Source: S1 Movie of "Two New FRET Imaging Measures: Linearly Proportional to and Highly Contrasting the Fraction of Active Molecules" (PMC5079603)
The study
The authors work on how to turn the two fluorescence images (donor CFP and acceptor YFP, both under donor excitation) of an intramolecular FRET biosensor into a map of molecular activity. They compare the usual acceptor/donor ratio with two other calculations of their own.

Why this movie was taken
It applies the calculations to real data. A human HT-1080 cell expressing Raichu-Cdc42, a FRET biosensor for Cdc42 activity, migrates spontaneously on collagen-coated glass (widefield, 60x oil objective, 4x4 binning). All four panels are heat maps of the cell; blue is low and red is high on each colour bar. RAT is the acceptor/donor ratio; LP and HC are the authors' two measures. Top row: RAT (left) and LP (right), both on a scale of about 0.7 to 1.3. Bottom row: RAT again (left) and HC (right), both on a scale of 0 to 3. Uniform dark blue outside the cell is background. No clock or scale bar is visible; frame interval and pixel size are not stated.

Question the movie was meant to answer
How does Cdc42 activity in a moving cell look over space and time under each measure, when shown on the same colour range?

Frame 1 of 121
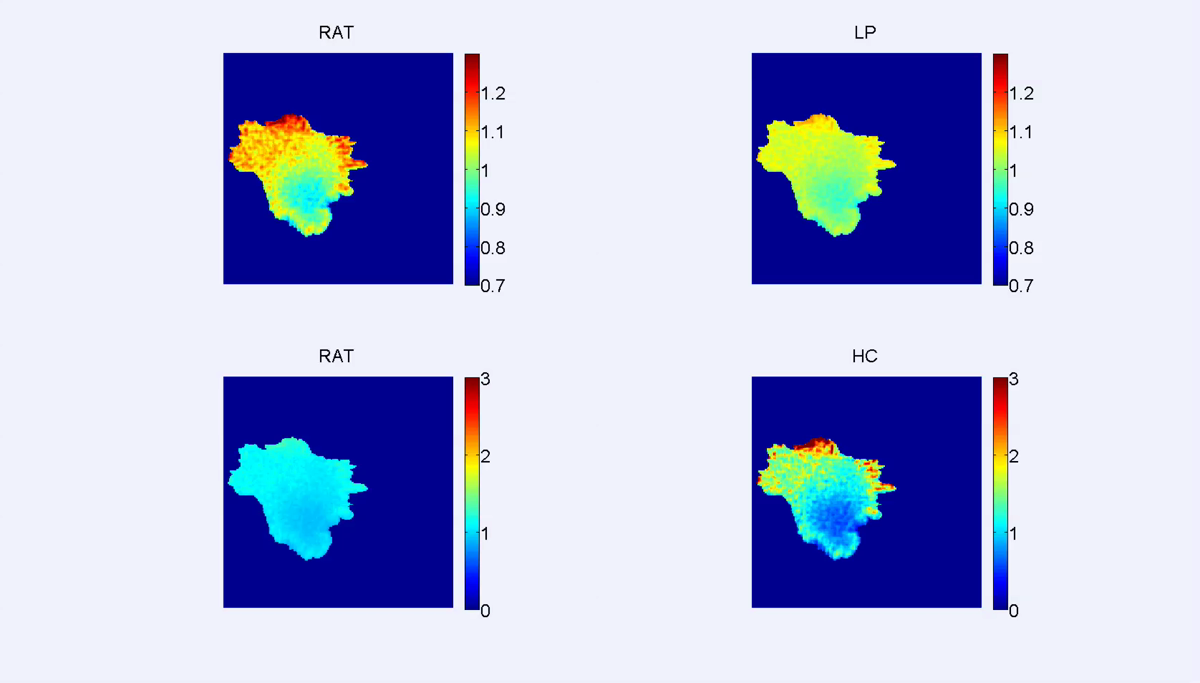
This HT-1080 fibrosarcoma cell is already polarised in Cdc42 activity, high along its broad, ruffled margin and low over the cell body. Cdc42 is a small GTPase that GEFs load with GTP and GAPs switch off. In its GTP form it recruits effectors such as N-WASP and PAK, which promote actin assembly, filopodia and polarity. Raichu-Cdc42 joins Cdc42 to a PAK-derived binding domain between the two fluorophores, so GTP loading folds the probe and raises FRET. It therefore reports the local GEF/GAP balance acting on the probe, rather than endogenous Cdc42 directly.

RAT rises from about 0.9 over the body, probably around the nucleus, to above 1.2 in one rounded marginal lobe and at the tips of the spiky protrusions on one flank. The narrow opposite end is intermediate to low, which suggests a tail, though one frame cannot show the direction of travel. All measures keep this gradient, but LP compresses it (about 0.95 to 1.1) and HC stretches it (roughly 0.5 to 3), so contrast between panels is not a difference in biology. The thin edge gives little signal, so noise or background error could exaggerate its peaks. The movie will test whether high activity follows protrusion as the cell moves.

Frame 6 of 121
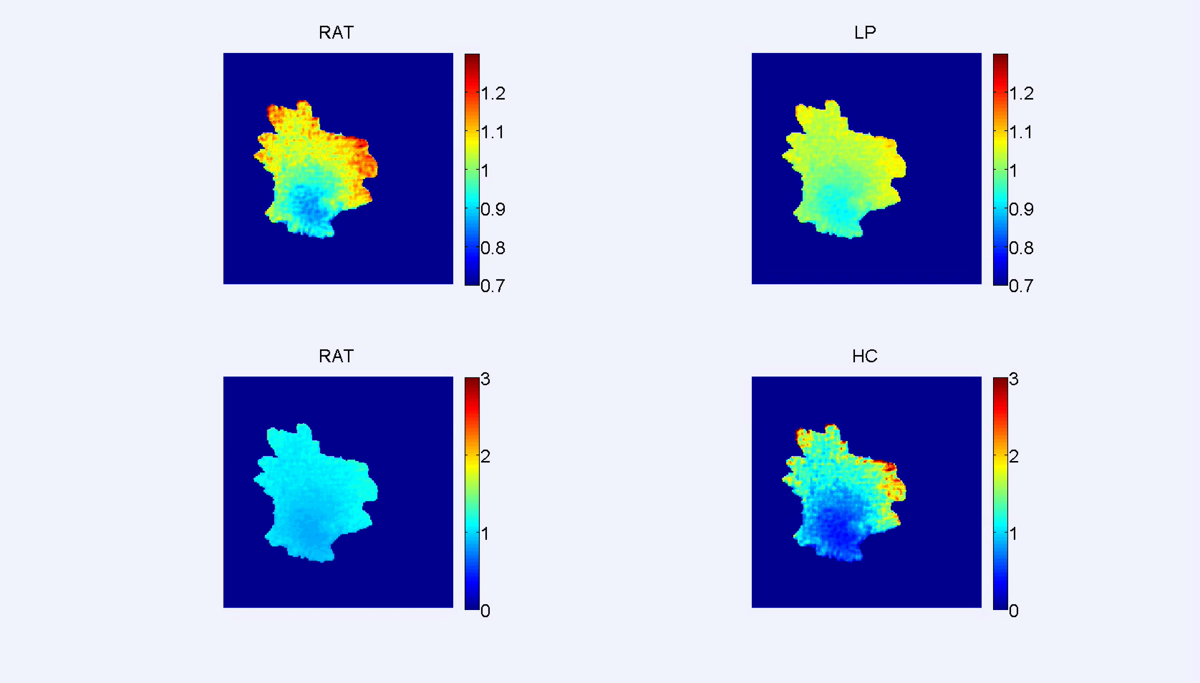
The cell is reshaping its front: one broad lobe withdraws while two other sectors advance, and Cdc42 activity shifts with them. The lobe opposite the spiky flank retracts early in the interval, its RAT falling from about 1.1 towards 1.05. Meanwhile the spikes widen and merge into a nearly continuous lamella that stays around 1.15-1.2. Such competition between fronts probably reflects GEFs and actin regulators concentrating at one margin while contractility pulls in another, though neither is imaged.

Activity and protrusion are not simply proportional. The rounded lobe extends and splits into finger-like projections, yet its peak activity shrinks to scattered edge patches, most clearly in HC.

The narrow end barely moves, but its rim falls from about 1.0 to 0.9 and merges with a deepening low zone over the body. This strengthens the tail interpretation and the front-rear gradient. Acceptor bleaching could lower RAT everywhere, but the persistently high flank argues against it as the whole explanation.

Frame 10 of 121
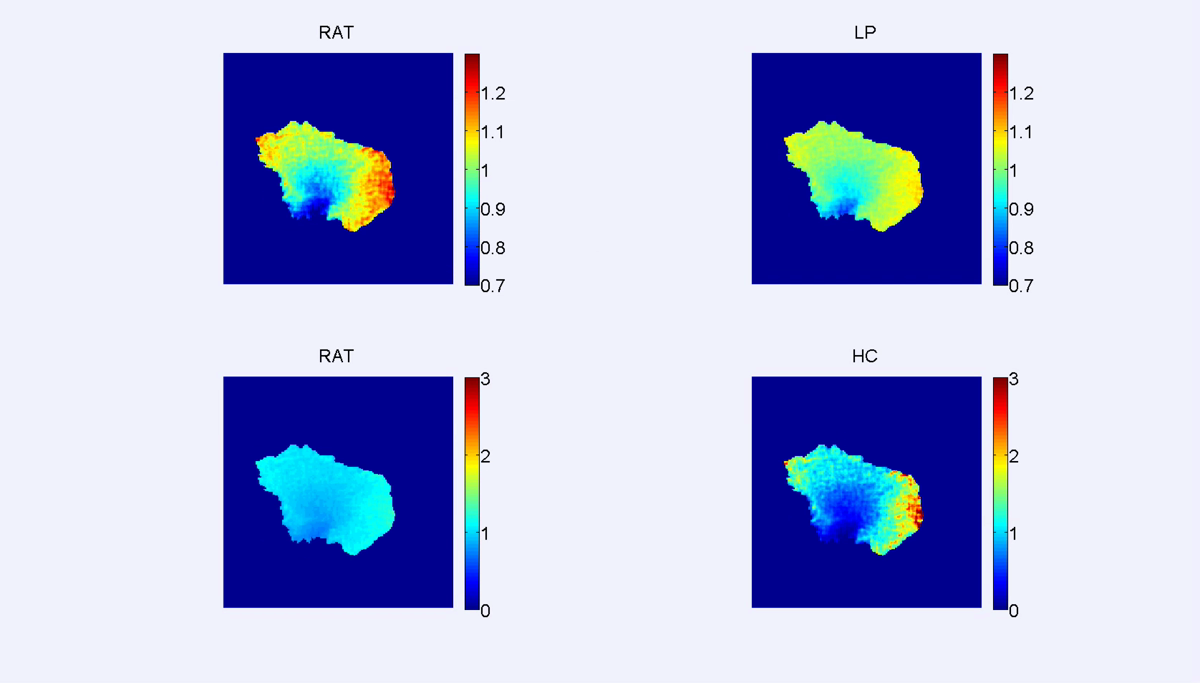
The cell resolves the competition in favour of the flank lamella. Its gaps fill and it advances into a smooth, convex edge, gaining ground beside the former tail too, while a broad Cdc42-high band (RAT about 1.15-1.25) spans its margin. This fits Cdc42 driving actin assembly along a single front, though actin is not imaged and a correlation cannot show which leads.

The rival finger-bearing lobe thins to spikes, then collapses by the last frame, its RAT dropping from about 1.1 to near 1.0. The spikes may be adhesions holding on during withdrawal. The adjacent corner stays moderately active without advancing, so Cdc42 activity alone does not ensure protrusion.

The narrow end, nearly still before, now retracts, and its minimum deepens from about 0.87 to 0.75 and reaches the edge. LP and HC show the same drop. Simultaneous rise and fall argues for local regulation over bleaching, although rear thickening could contribute. The polarity axis is turning toward the flank.

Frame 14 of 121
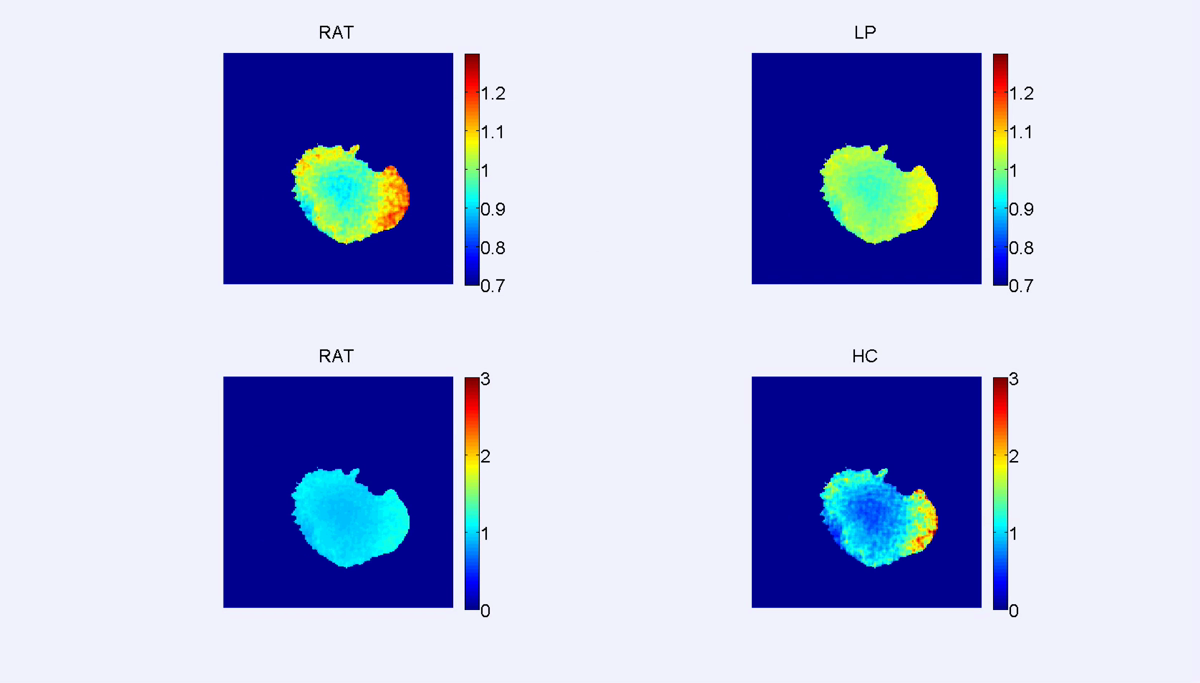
The cell commits to the flank as its front and pulls in the side opposite. The leading lobe creeps forward with RAT near 1.15-1.2, while the formerly stalled corner first draws out into spikes, then withdraws rapidly over the last two steps, leaving a smaller, rounder cell. This slow-then-fast sequence suggests contractility stretching adhesions until they release, though neither is imaged. The margin between front and rear also caves in, setting the active lobe apart.

The old narrow end was therefore not the lasting tail. Its deep low shrinks to a sliver and rises from about 0.75 to 0.85-0.9, while the neighbouring edge spreads. The remaining central low, near 0.93, is now distinct and probably lies over the thick nuclear region.

The withdrawing rim stays near 1.05-1.1, even rising slightly at the end, so retraction does not require locally minimal Cdc42 activity. Rather, the edge with the highest activity is the one that keeps advancing. HC shows this contrast most strongly, LP least.

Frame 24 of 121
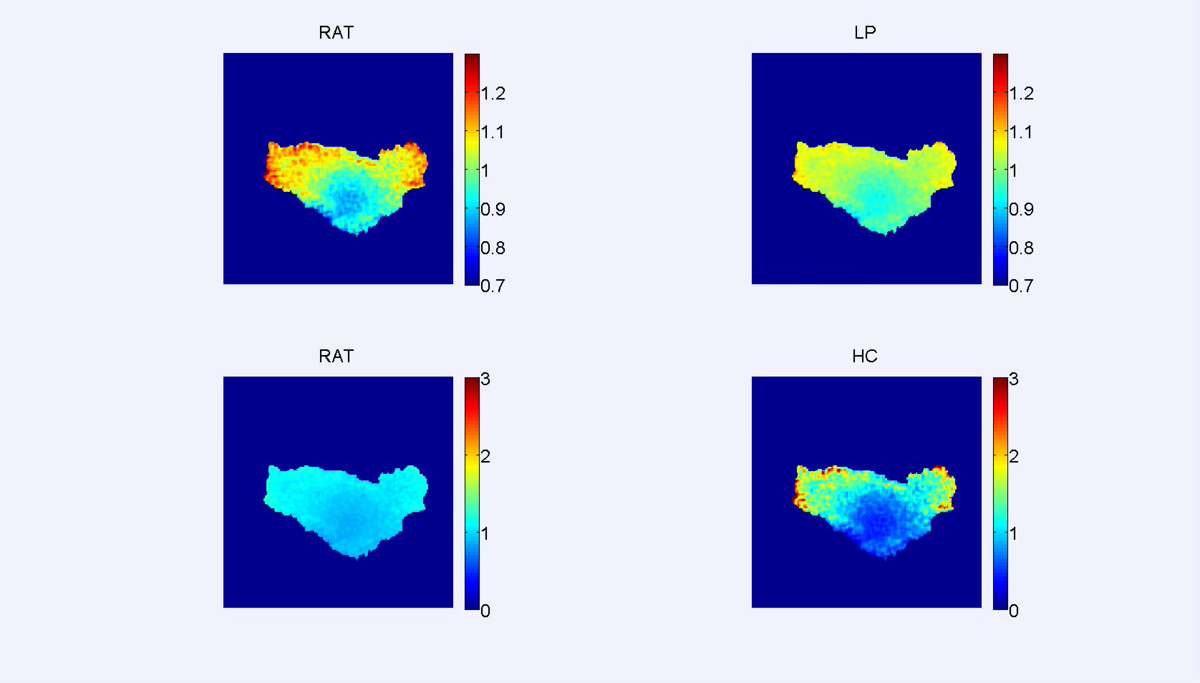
The cell reverses its commitment to a single front: the side that had just withdrawn spreads again, leaving a broad cell with two active ends. My call that the flank had won was premature. The re-extending corner rises in RAT from about 1.05-1.1 to 1.15-1.25 as it advances, while the former leading lobe stays active but shifts its peaks toward its outer tip.

A third front tests the link more directly. The pole beside the body first pushes out spikes and brightens to about 1.15-1.2, then narrows as its RAT falls, and finally retracts at about 0.95. Activity declines before most of the retraction, consistent with GAPs outpacing GEFs and weakening protrusion, though order alone does not prove cause.

The edge between this pole and the re-extending corner caves in, dipping to about 0.75, probably under contractility. The central low now lies toward the retracting side, suggesting a new rear. HC separates both ends from it most sharply.

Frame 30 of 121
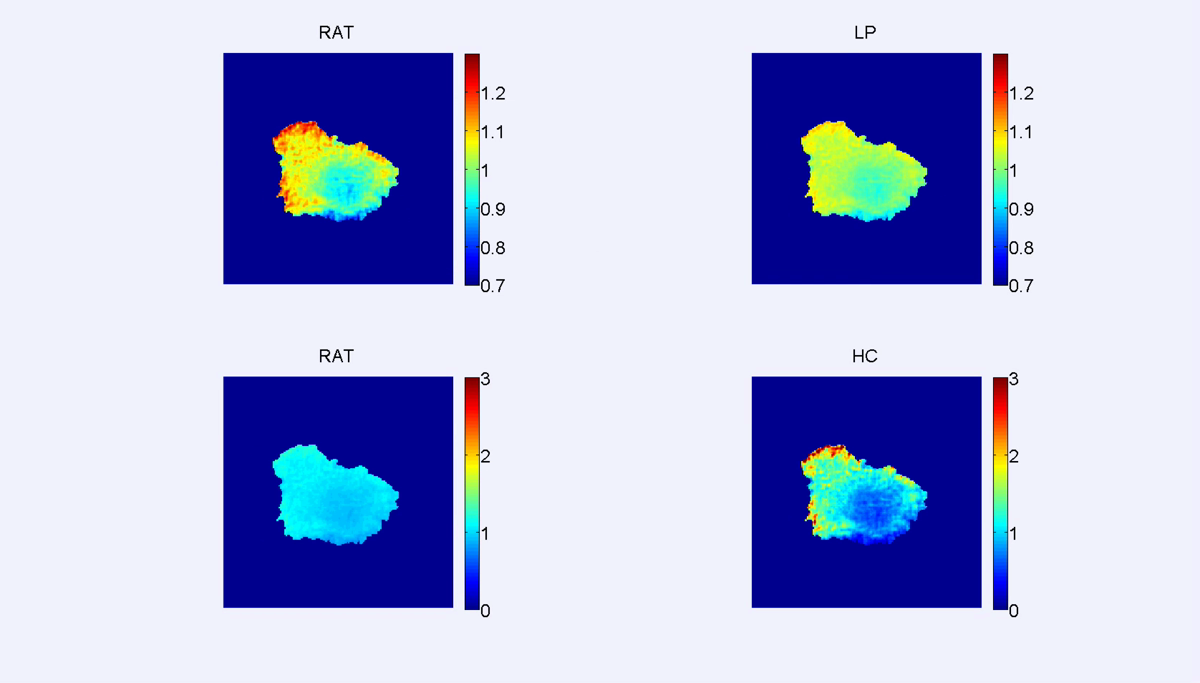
The cell abandons one of its two fronts and concentrates Cdc42 activity in the other. The former leading lobe stops growing first; its RAT then falls from about 1.15 to 1.05 while its tip holds position. It withdraws rapidly over the last three steps at about 1.0. The third pole followed the same order: outward growth stalled, activity fell, then the edge came in. Falling Cdc42 therefore comes before the withdrawal but not before the slowing, so it may follow from the stall as easily as weaken the edge's protrusive support. In other HT-1080 cells carrying this probe, edge movement led Cdc42 activity by 30-60 s [PMC4669460]. Neither actin nor myosin is imaged.

The re-extended corner remains active but turns. Its outermost point draws back slightly, while a rounded lobe beside it advances at about 1.2-1.25. The caved-in edge fills from its active side, rising from about 0.8 to 1.1-1.2.

The old pole flattens into a low rim near 0.8, consistent with a rear. A rim patch near the withdrawing lobe reaches about 1.15, again best resolved in HC, so Cdc42 is not confined to the winning front.

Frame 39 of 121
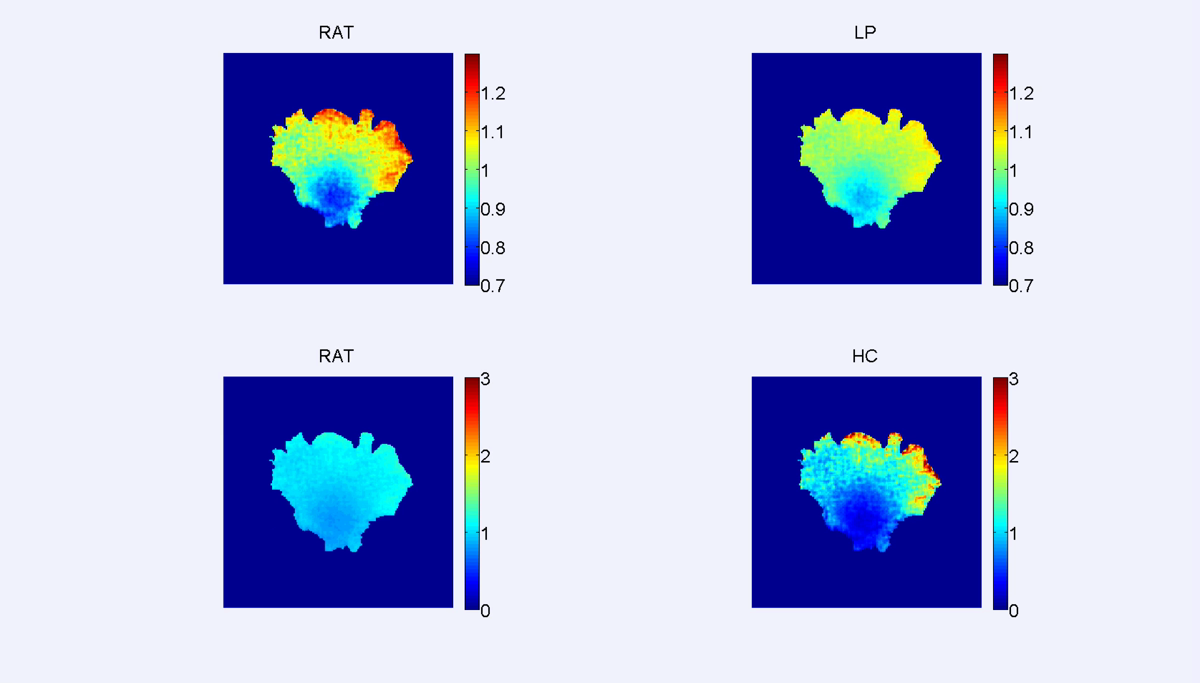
The cell rebuilds itself as a fan, with a broad Cdc42-active front opposite a narrow rear, so the single-front state I described last time was brief. The withdrawing lobe finishes rounding off, then a spike grows from the neighbouring rim, where a patch of about 1.15 was already present. The side beside it spreads into a jagged lamella, brightening from about 1.1 to 1.2 while it advances, not beforehand. Activity therefore precedes protrusion at the spike but rises with it, or slightly after it, along the side. Local GEF activation could seed the spike, while the moving side may recruit or reinforce Cdc42 as it spreads; neither GEFs nor actin is imaged.

The previous winner loses its lower corner first. Its outer edge stops growing but stays near 1.2 for most of the interval, then drops to about 1.05 while nearly holding position; earlier behaviour predicts withdrawal next.

The low-activity rim briefly pushes out a foot at about 1.05-1.1, which narrows as it falls to 0.85. The central low deepens from 0.93 to 0.8, perhaps partly from body thickening. LP retains this gradient weakly; HC exaggerates it.

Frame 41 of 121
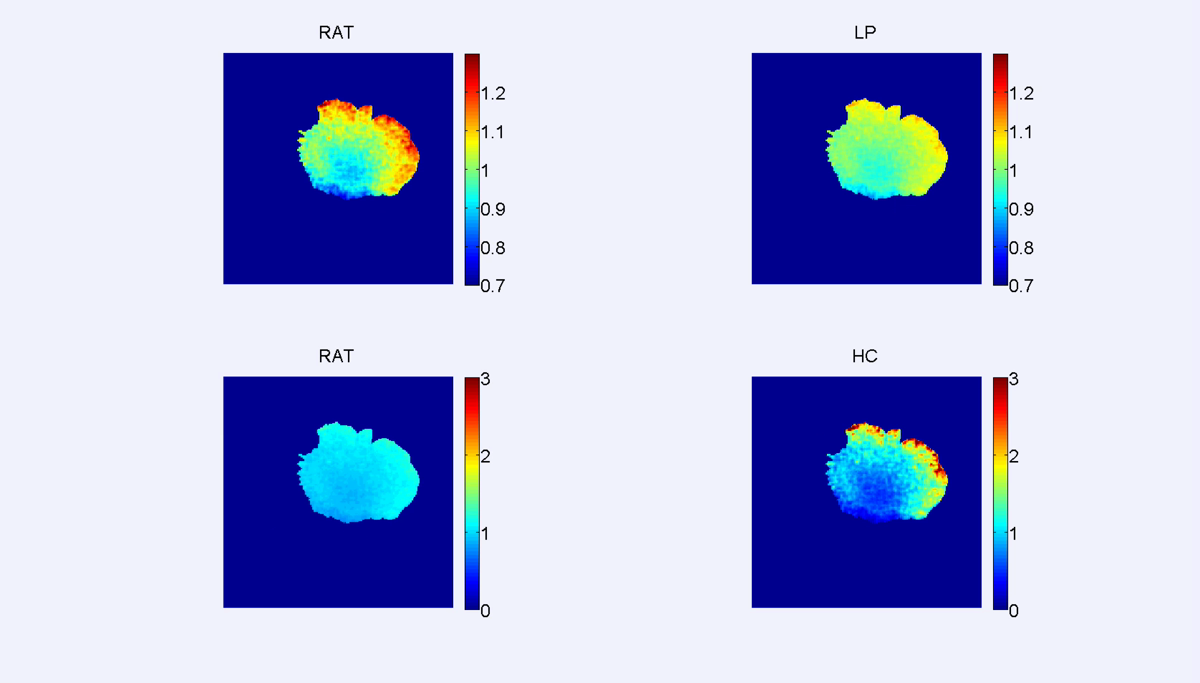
The cell completes a protrude-and-release cycle, pulling in its rear and old front while the Cdc42-active margin moves ahead. The previous winner's outer edge, already down to about 1.05, withdraws as predicted: slightly at first, then fast, leaving short spikes that are probably retraction fibres at lingering adhesions. This is the third time falling activity has preceded withdrawal.

The rear follows the same slow-then-fast course. Its foot shrinks and drops to about 0.8 first, then the whole narrow end is drawn in, consistent with adhesions releasing under contractile tension, though neither is imaged.

Meanwhile the front advances modestly, its gaps partly filling, with RAT at 1.2-1.25. After release the central low recovers from about 0.8 to 0.9-0.93, leaving the minimum as a thin rear rim. An earlier rear low also shrank and rose as its side was reshaped, so the deep low probably marks a transient rear state, although changing cell thickness could contribute. HC shows the recovery too; LP only faintly.

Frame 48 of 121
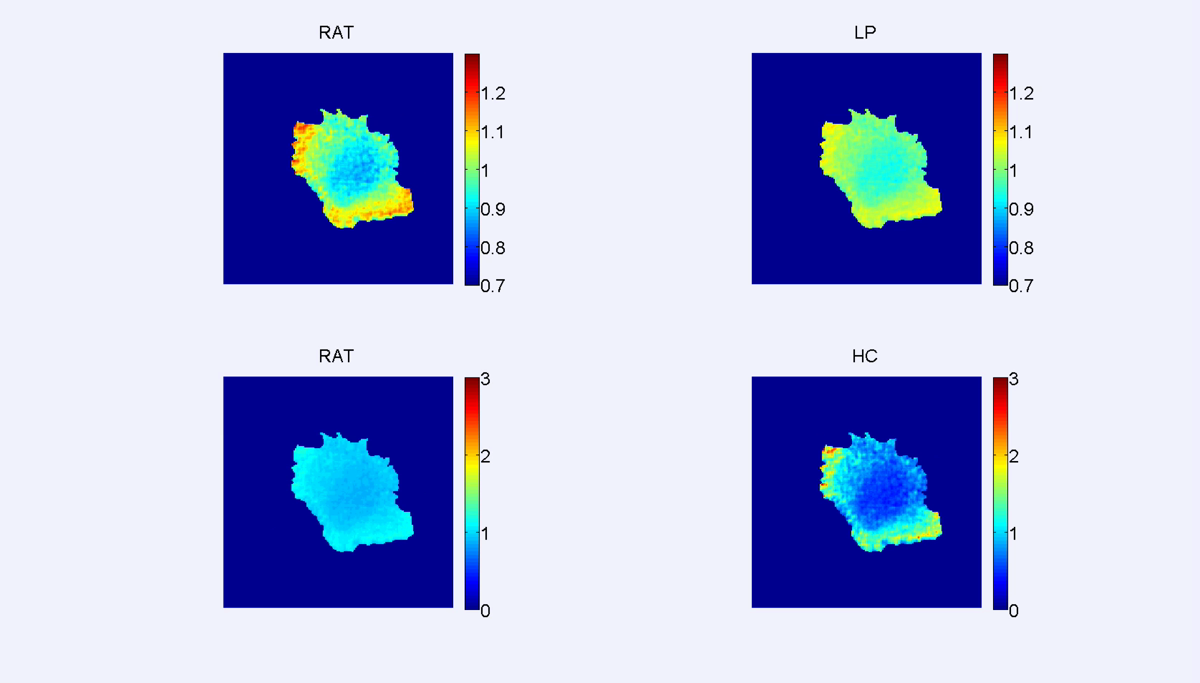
The cell dismantles its front and builds two new ones, turning part of its former rear into leading edge. The old front loses activity first: its RAT falls from 1.2-1.25 to about 1.1 while the edge still holds and extends small spikes. It then frays and collapses to short spikes, and the adjoining side caves in at about 1.0. This fourth fall-then-withdraw sequence strengthens the link, although contractility and adhesions remain unseen.

The thin rear rim near 0.8 vanishes within one step, supporting a transient rear state, though loss of dim edge pixels could contribute. A small spike and then a pointed corner emerge there, and the gap between them fills into a lamella as RAT reaches 1.1-1.15. Here activity and spreading rise together, so neither clearly leads.

The opposite flank brightens from about 1.05 to 1.15-1.2 while creeping outward by roughly a tenth of the cell's diameter, more slowly than the rear-derived lamella. Probably GEF activity has redistributed to both margins; HC separates them best from the low body.

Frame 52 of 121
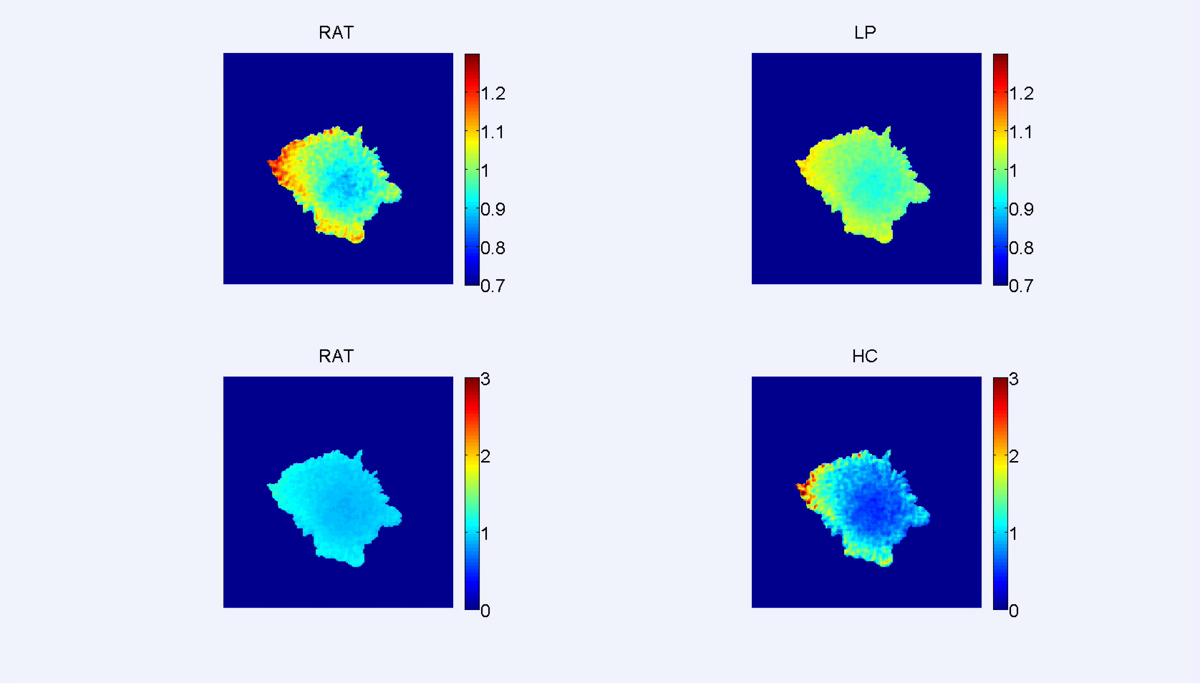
The cell turns its Cdc42-active flank into the leading edge and splits the lamella that grew from the old rear. The flank, already creeping outward as it brightened, speeds up and pushes out into a broad wedge, its RAT rising from about 1.15 to 1.2 and its tip reaching about 1.25. Activity and advance climb together here, so neither clearly leads; Cdc42 could be driving actin assembly, or growing protrusion could be reinforcing Cdc42, and actin is not imaged.

The rear-derived lamella first notches in the middle. Its outer corner then drops from about 1.15 to 1.03 while nearly holding position, before narrowing and drawing in as a small knob near 1.0. This is the fifth fall-then-withdraw sequence. The other half stays near 1.1-1.15 and creeps outward, so sister parts of one lamella take different fates according to local activity.

The old front's spikes are mostly absorbed as that edge withdraws and smooths, while its side nearest the wedge rises to about 1.1, suggesting activity spreading sideways. HC highlights the new tip most strongly. Earlier reversals make this dominance provisional.

